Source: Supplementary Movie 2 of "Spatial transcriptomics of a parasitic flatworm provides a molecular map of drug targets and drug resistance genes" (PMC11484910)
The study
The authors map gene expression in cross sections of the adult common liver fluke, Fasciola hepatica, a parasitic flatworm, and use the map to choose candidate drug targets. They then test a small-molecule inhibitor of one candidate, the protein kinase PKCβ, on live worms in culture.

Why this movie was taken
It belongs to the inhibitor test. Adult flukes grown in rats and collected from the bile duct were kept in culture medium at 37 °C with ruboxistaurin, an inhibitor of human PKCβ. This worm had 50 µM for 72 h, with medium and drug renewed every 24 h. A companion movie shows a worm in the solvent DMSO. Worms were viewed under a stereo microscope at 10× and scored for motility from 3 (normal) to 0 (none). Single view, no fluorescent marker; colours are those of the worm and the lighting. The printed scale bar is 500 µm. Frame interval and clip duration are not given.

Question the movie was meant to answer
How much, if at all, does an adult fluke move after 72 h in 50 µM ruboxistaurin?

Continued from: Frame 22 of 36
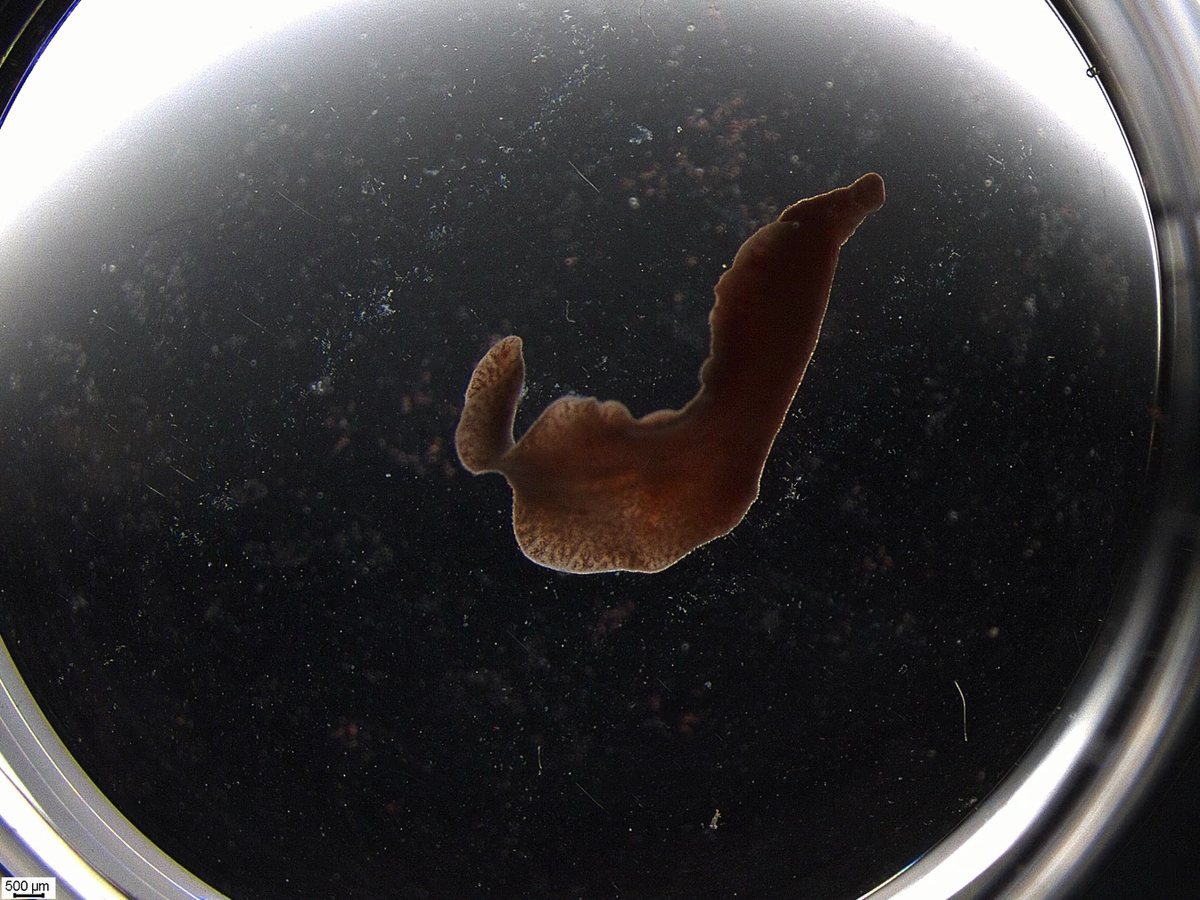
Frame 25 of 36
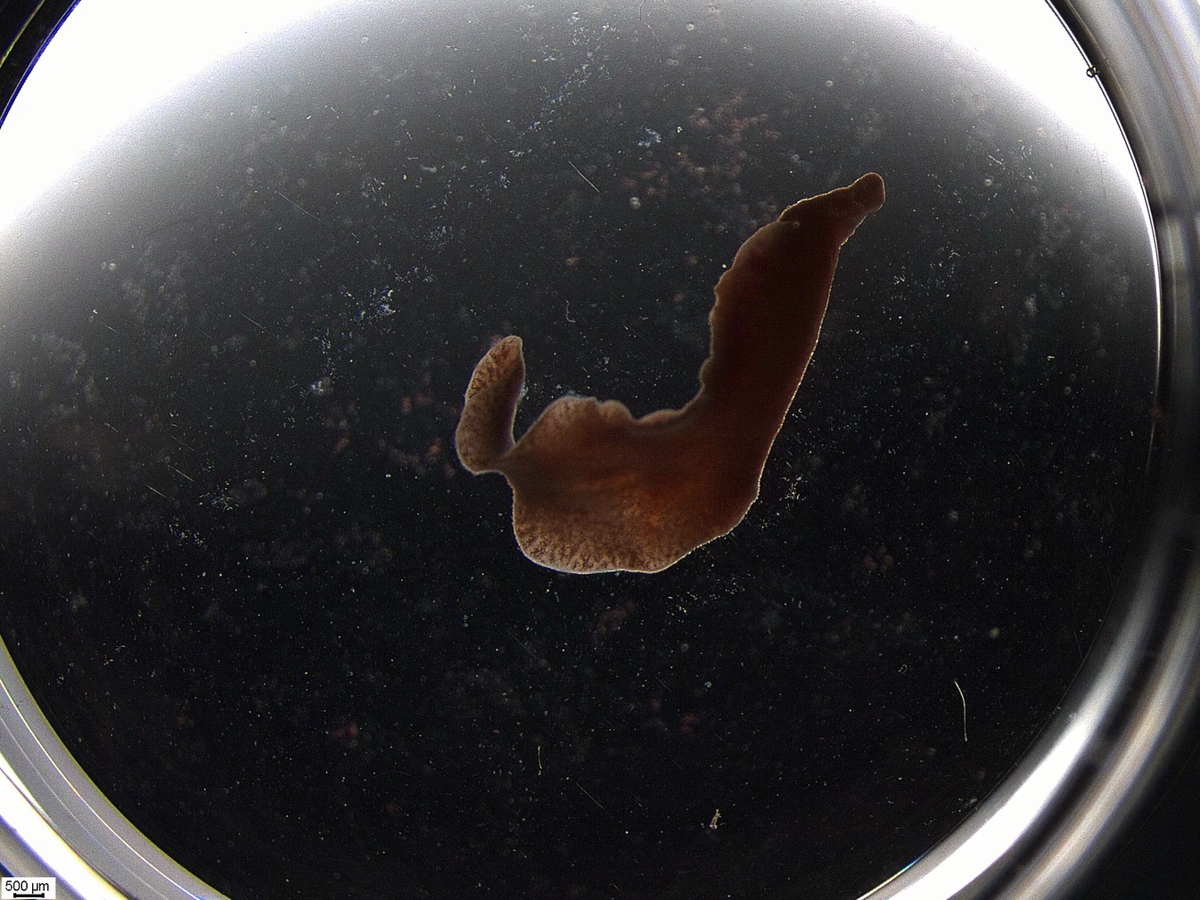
The fluke's body-wall muscle stays inactive: the head-end cone, the scallops, the constriction and the folded-back part hold their positions throughout, with no brief twitch between. The body also neither swells nor shrinks visibly, and no new material lifts off its surface, so this interval shows no sign of rapid tegument failure. Slow leakage or fine surface damage after 72 h in the drug would still go unseen.

Particles in the medium drift in different directions on different sides of the worm, about 0.2 mm over this interval in the open dish beyond the folded-back part and less than 0.1 mm on the convex side, but each region moves smoothly. A bending worm would push nearby material back and forth; in the companion solvent movie, particles close to the moving fluke do follow zigzag paths. The smooth drift beside this worm therefore fits flow in the medium and strengthens the reading that its muscle is doing no work. The movie still supports a motility score at or near 0, but cannot tell paralysis from death or link the loss to PKCβ.

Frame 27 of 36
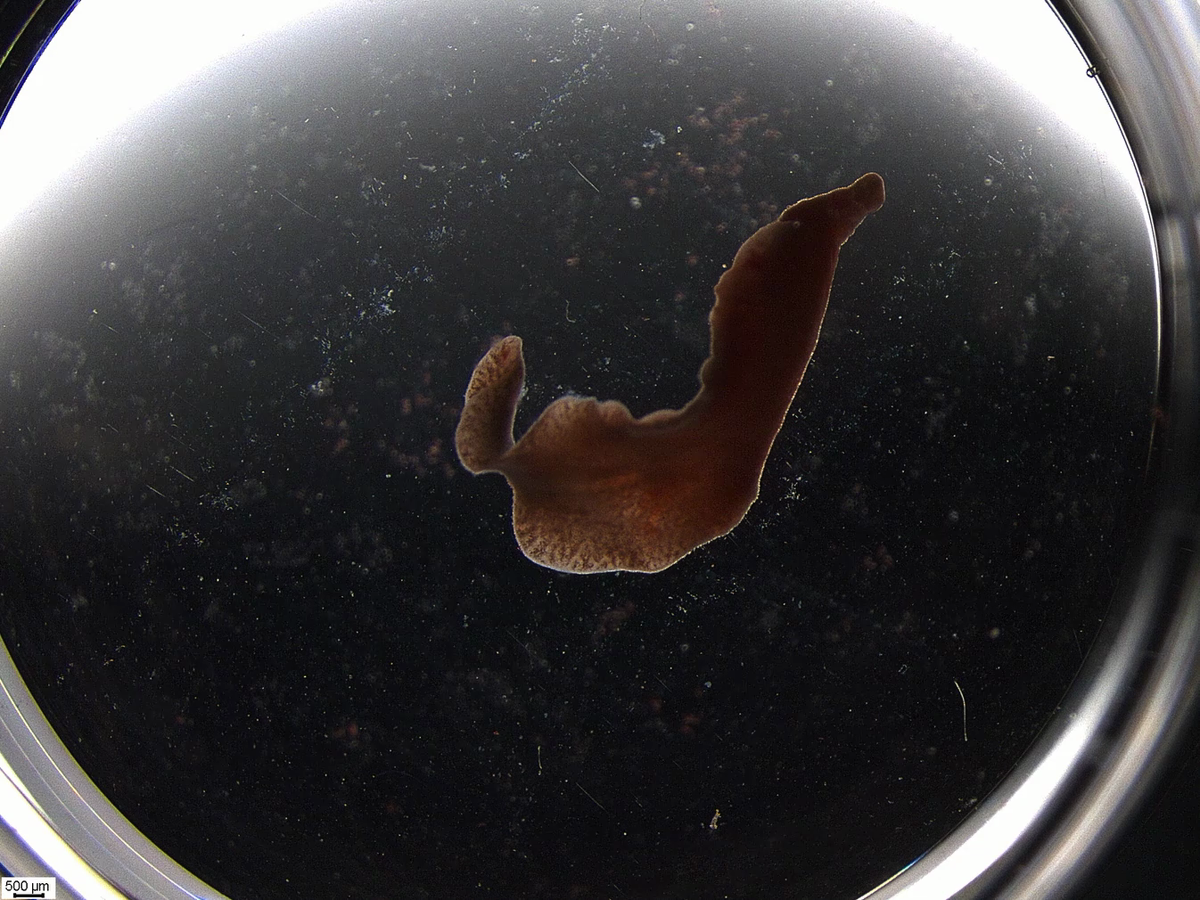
The fluke's body-wall muscle remains inactive over this short interval: the head-end cone, the scalloped margin, the constriction and the folded-back part keep their shape and position, with no twitch in between. Loose material in the medium creeps on smoothly along the paths seen before, so weak flow still accounts for the only motion.

The stillness involves the whole visible body, which narrows the possible causes a little. In other work, isolated Fasciola muscle strips still contract, and FMRFamide-like peptides raise the frequency and size of those contractions through a pathway that a PKC inhibitor blocks (PMC2919380). Loss of head ganglion output alone would therefore probably leave some local activity. A more widespread failure, in the nerve cords and peripheral nerves, in the muscle or its PKC-dependent excitation, or in its energy supply, seems likelier, but this movie cannot choose among these or show whether PKCβ inhibition is the cause.

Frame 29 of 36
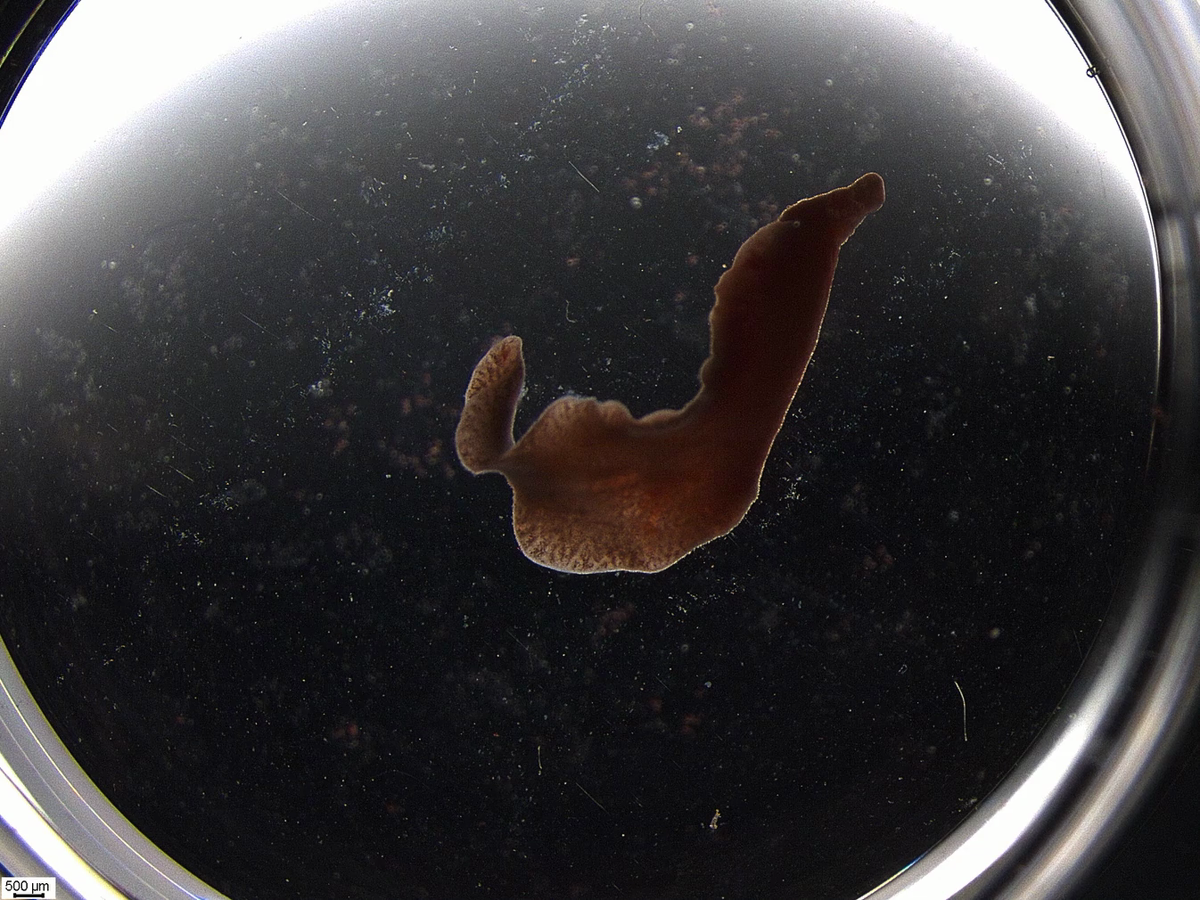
The fluke's body-wall muscle still produces no visible movement: the head-end cone, the scallops, the constriction and the folded-back part stay in register, and their internal speckling does not shift. Only loose material in the medium creeps and slightly changes shape, so weak flow remains enough to explain the motion.

The longer stillness still fits a motility score at or near 0. One alternative not yet considered is temperature. The worm was cultured at 37 °C, and if it cooled on the microscope stage, its nerves and muscle would probably work more slowly. The companion DMSO worm, filmed in what looks like the same kind of set-up, bends and refolds its margins repeatedly, so cooling or handling alone is unlikely to explain a complete loss of visible movement. That comparison favours an effect of the drug, but does not show whether the loss comes through PKCβ, or whether this worm is alive.

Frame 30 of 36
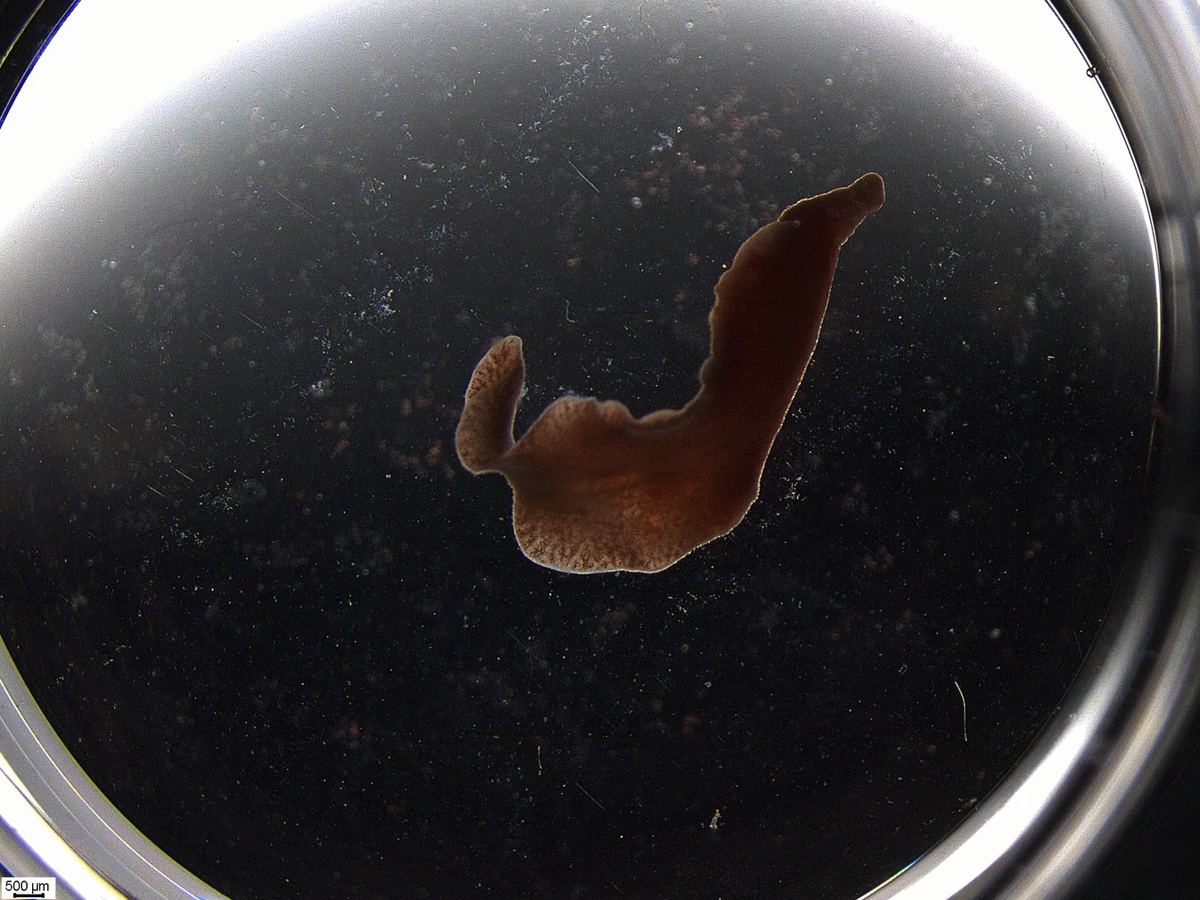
The fluke's neuromuscular system again produces no visible movement: over this single-frame step the head-end cone, the scallops, the constriction and the speckled folded-back part all keep their shape and place. The loose clumps in the medium shift a little and one changes shape, so weak flow still explains the only motion.

Nothing has touched or otherwise visibly stimulated the worm in the frames so far, so the movie tests only spontaneous activity. A fluke with quiet motor nerves but working muscle might still contract if prodded, whereas one with failed muscle, or a dead one, would not. That matters for the score, because in related Fasciola inhibitor tests 0 was given only to worms that stayed still when prodded with forceps, and such worms were considered dead (PMC7779637). The record therefore fits a score at or near 0, but leaves open whether the worm could still respond and whether PKCβ inhibition is the reason for its stillness.

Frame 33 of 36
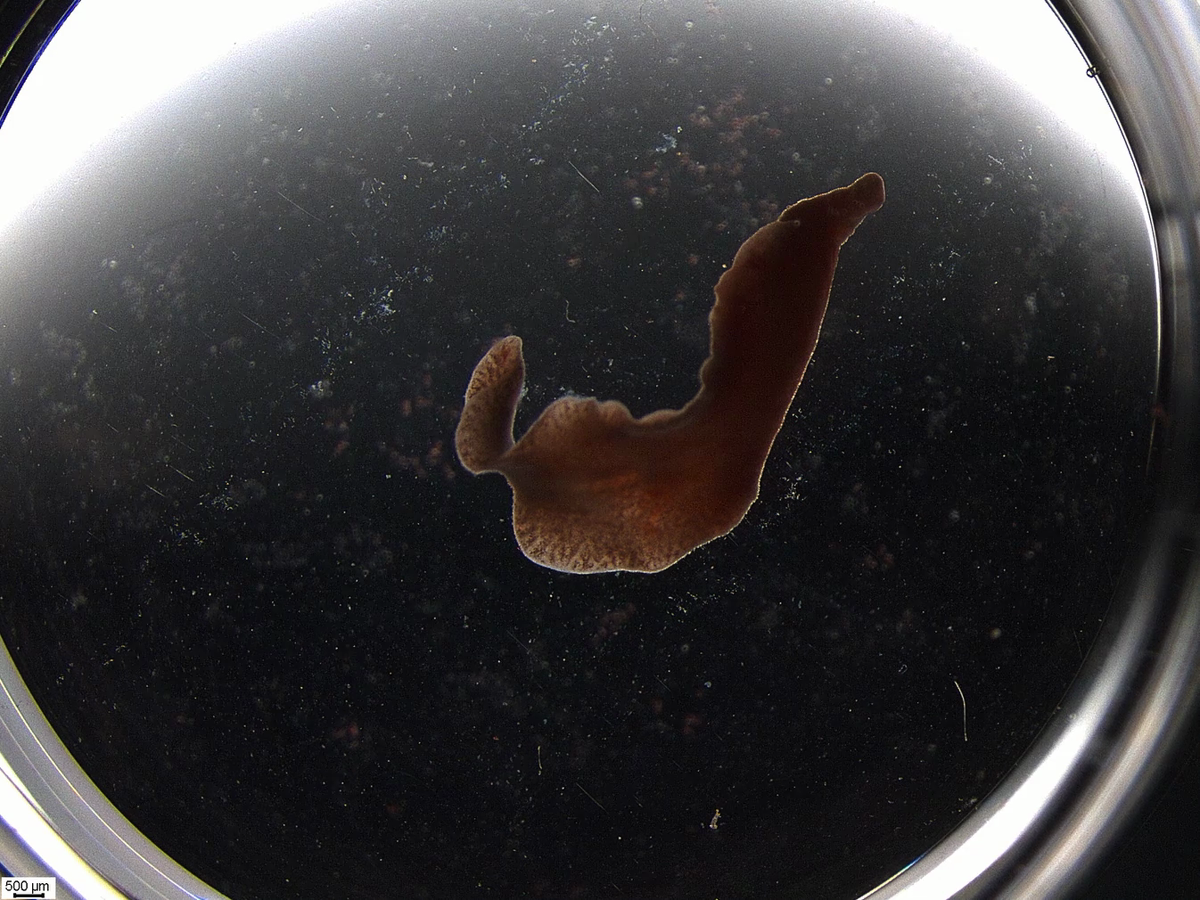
The fluke's body-wall muscle remains inactive: the head-end cone, the scallops, the constriction and the folded-back part hold their outlines, and the speckling along the broad margin keeps its pattern, with no twitch that comes and goes. The loose clumps on the head side creep slightly further in the direction already seen, so weak flow in the medium still accounts for the only motion.

With little of the record left, the movie fits a motility score at or near 0 under the drug. The dose limits what this says about the target. Ruboxistaurin inhibits human PKCβ at about 5 nM and affects at least one other kinase, PDK1, at higher concentrations (PMC12837073), so 50 µM is roughly 10,000 times higher. Uptake across the tegument and weaker binding to the fluke enzyme could justify some of that excess, but other kinases could well be inhibited too. The stillness therefore shows lost spontaneous movement, not that PKCβ is responsible or that the worm is dead.

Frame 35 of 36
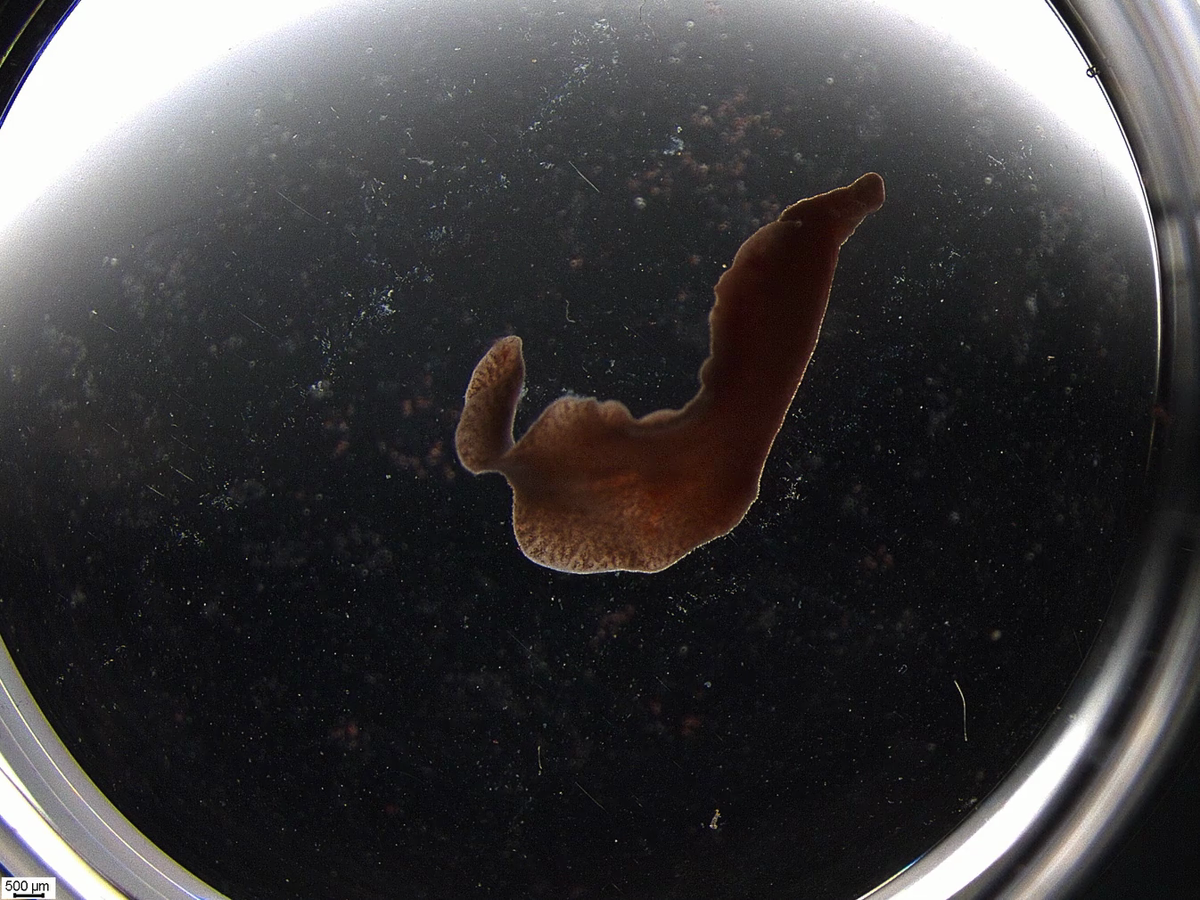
The fluke's body-wall muscle remains inactive almost to the end of the record: the head-end cone, the scallops, the constriction and the folded-back part keep their shape and place, with no twitch in between. A loose clump on the head side drifts on and turns, so weak flow still accounts for the motion.

For the movie's question, this worm shows no spontaneous movement in the frames so far, which fits a score of 0, although the clip does not show it being prodded and a rare movement outside the clip could be missed. Many fixed specks and scratches also appear in the solvent movie, so they belong to the dish or stage and say nothing about the worm. The blurred brownish clumps are different: they are sparser around the solvent worm, and may be gut contents, shed tissue or eggs released before the clip, since the medium was renewed every 24 h. They could equally be precipitate, so they are not evidence of damage. Paralysis and death remain unseparated, and PKCβ's role is untested here.

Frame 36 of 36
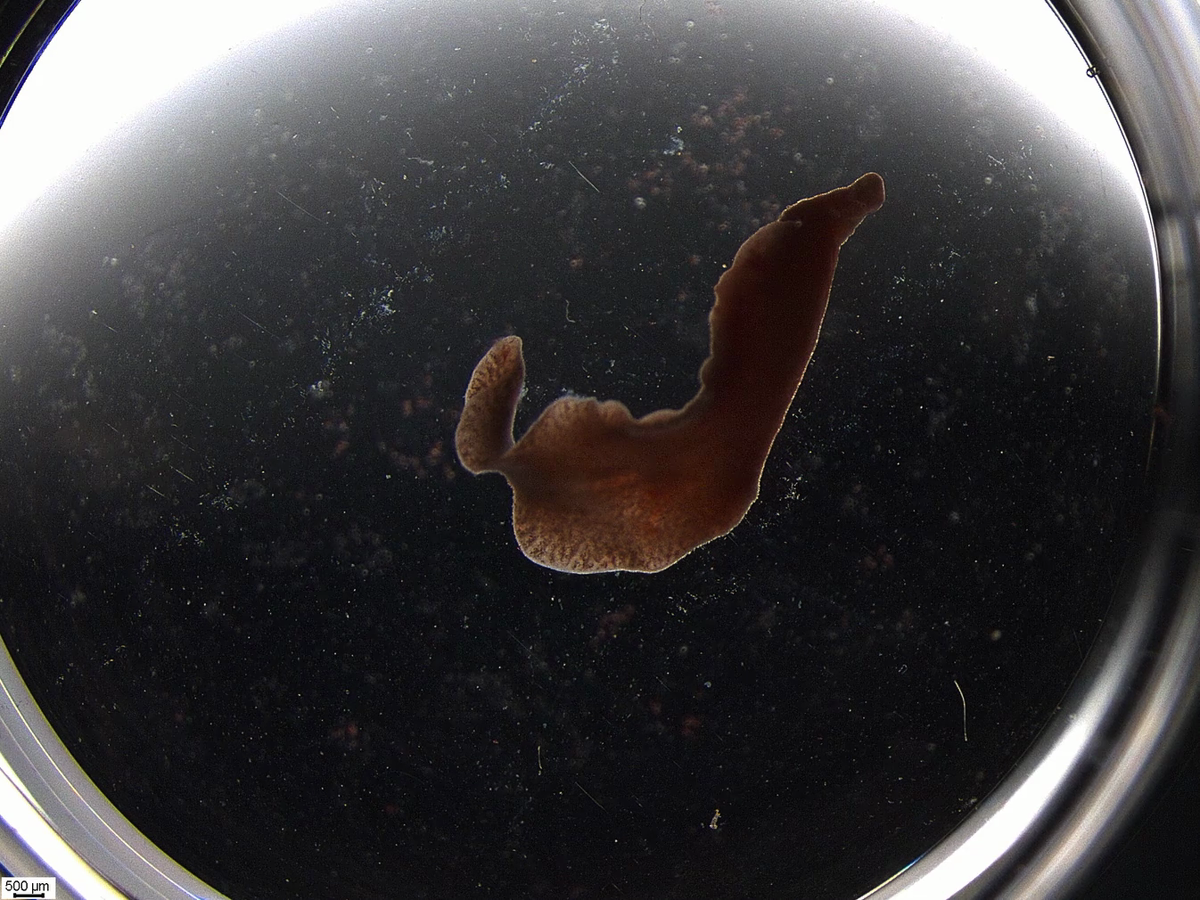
The fluke's body-wall muscle ends the record as it began, with no visible contraction. This last frame is essentially a repeat of the one before, so it adds no independent evidence.

Across the whole movie, the answer to its question is that this worm shows no spontaneous movement after 72 h in 50 µM ruboxistaurin, which fits a score of 0. The one change in the body is a slow, even displacement of the head-end cone by about 10 µm over the clip, with no twitch or reversal; it could be passive drift or very slow relaxation, so whether contracture or slack tissue holds the bend is still unknown. The solvent worm, filmed in a similar set-up, folds and bends throughout, which makes the drug the likelier reason for the stillness. Telling paralysis from death would need a prod, a viability stain or recovery after washout. Linking the loss to PKCβ would need lower doses, a second inhibitor or knockdown of the fluke gene.

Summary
An adult liver fluke moves with circular, longitudinal and diagonal muscle beneath its syncytial tegument, working against soft parenchyma under nervous control. Active flukes lengthen, bend and probe with the head end. PKC can tune this system: blocking it alters movement in schistosomes (PMC4055629), and isolated *Fasciola* muscle strips respond to excitatory peptides through a PKC-dependent pathway (PMC2919380).

Here, after 72 h in 50 µM ruboxistaurin, the fluke produced no visible contraction from frame 1 to frame 36 (real time unknown; several frames are repeats, leaving about 23 distinct images). It was already bent at frame 1, with a conical end that is probably the head, a scalloped inner margin and a constricted, folded-back part. All looked unchanged at frames 12, 22, 30 and 36, as did the speckling, probably vitelline follicles. The only body change was a slow, even displacement of the cone by about 10 µm, with no twitch. Meanwhile a loose clump on the concave side of the bend drifted about 1.7 mm by the scale bar, so time passed and the medium flowed weakly. The outline stayed intact, but whether contracture or slack tissue held the posture was not shown.

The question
The fluke shows no detectable spontaneous movement, which fits a motility score of 0 and agrees with the authors' label for this movie, score 0 (dead). The movie answers this clearly for this worm and clip: the body outline stays the same in every frame, and no twitch came and went. The companion DMSO worm (score 3), filmed in a similar set-up, bends, folds and reshapes its outline throughout, and particles beside it zigzag, whereas those beside this worm drift smoothly. Movements too small for this magnification, or rarer than the clip length, could be missed.

It does not answer why. The contrast with the DMSO worm makes the drug the likelier cause than cooling or handling, but that is one worm each. In related *Fasciola* tests a score of 0 required no response to forceps (PMC7779637), and no prod is shown here, so the movie alone cannot separate paralysis from death. At 50 µM, roughly 10,000 times the dose that half-inhibits human PKCβ (PMC12837073), off-target kinase inhibition is possible.

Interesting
First, the inner margin of the bend is scalloped while the outer margin is smooth. Longitudinal muscle may have locked in a shortened state on one side, or slack tissue may simply have buckled. Ruffling alone is no sign of the drug, since the moving DMSO worm also has ruffled margins, but its ruffles keep changing and these do not. Confidence is low; relaxing the worm in high-magnesium medium, or recording muscle tension, would help.

Second, a narrow waist separates the folded-back part from the body. It could be a local circular-muscle contracture or only a twist in the flat body. Confidence is low; turning the worm, phalloidin staining of muscle and filming from drug addition would tell.

Third, blurred brownish clumps and rings of very roughly 100-150 µm lie in the medium and look more abundant than around the DMSO worm. They are out of focus, so their true size is uncertain; eggs laid before movement was lost, gut contents, shed tissue or precipitate are all possible. Confidence is low; higher magnification to look for an operculum, and egg counts every 24 h against DMSO, would test it.

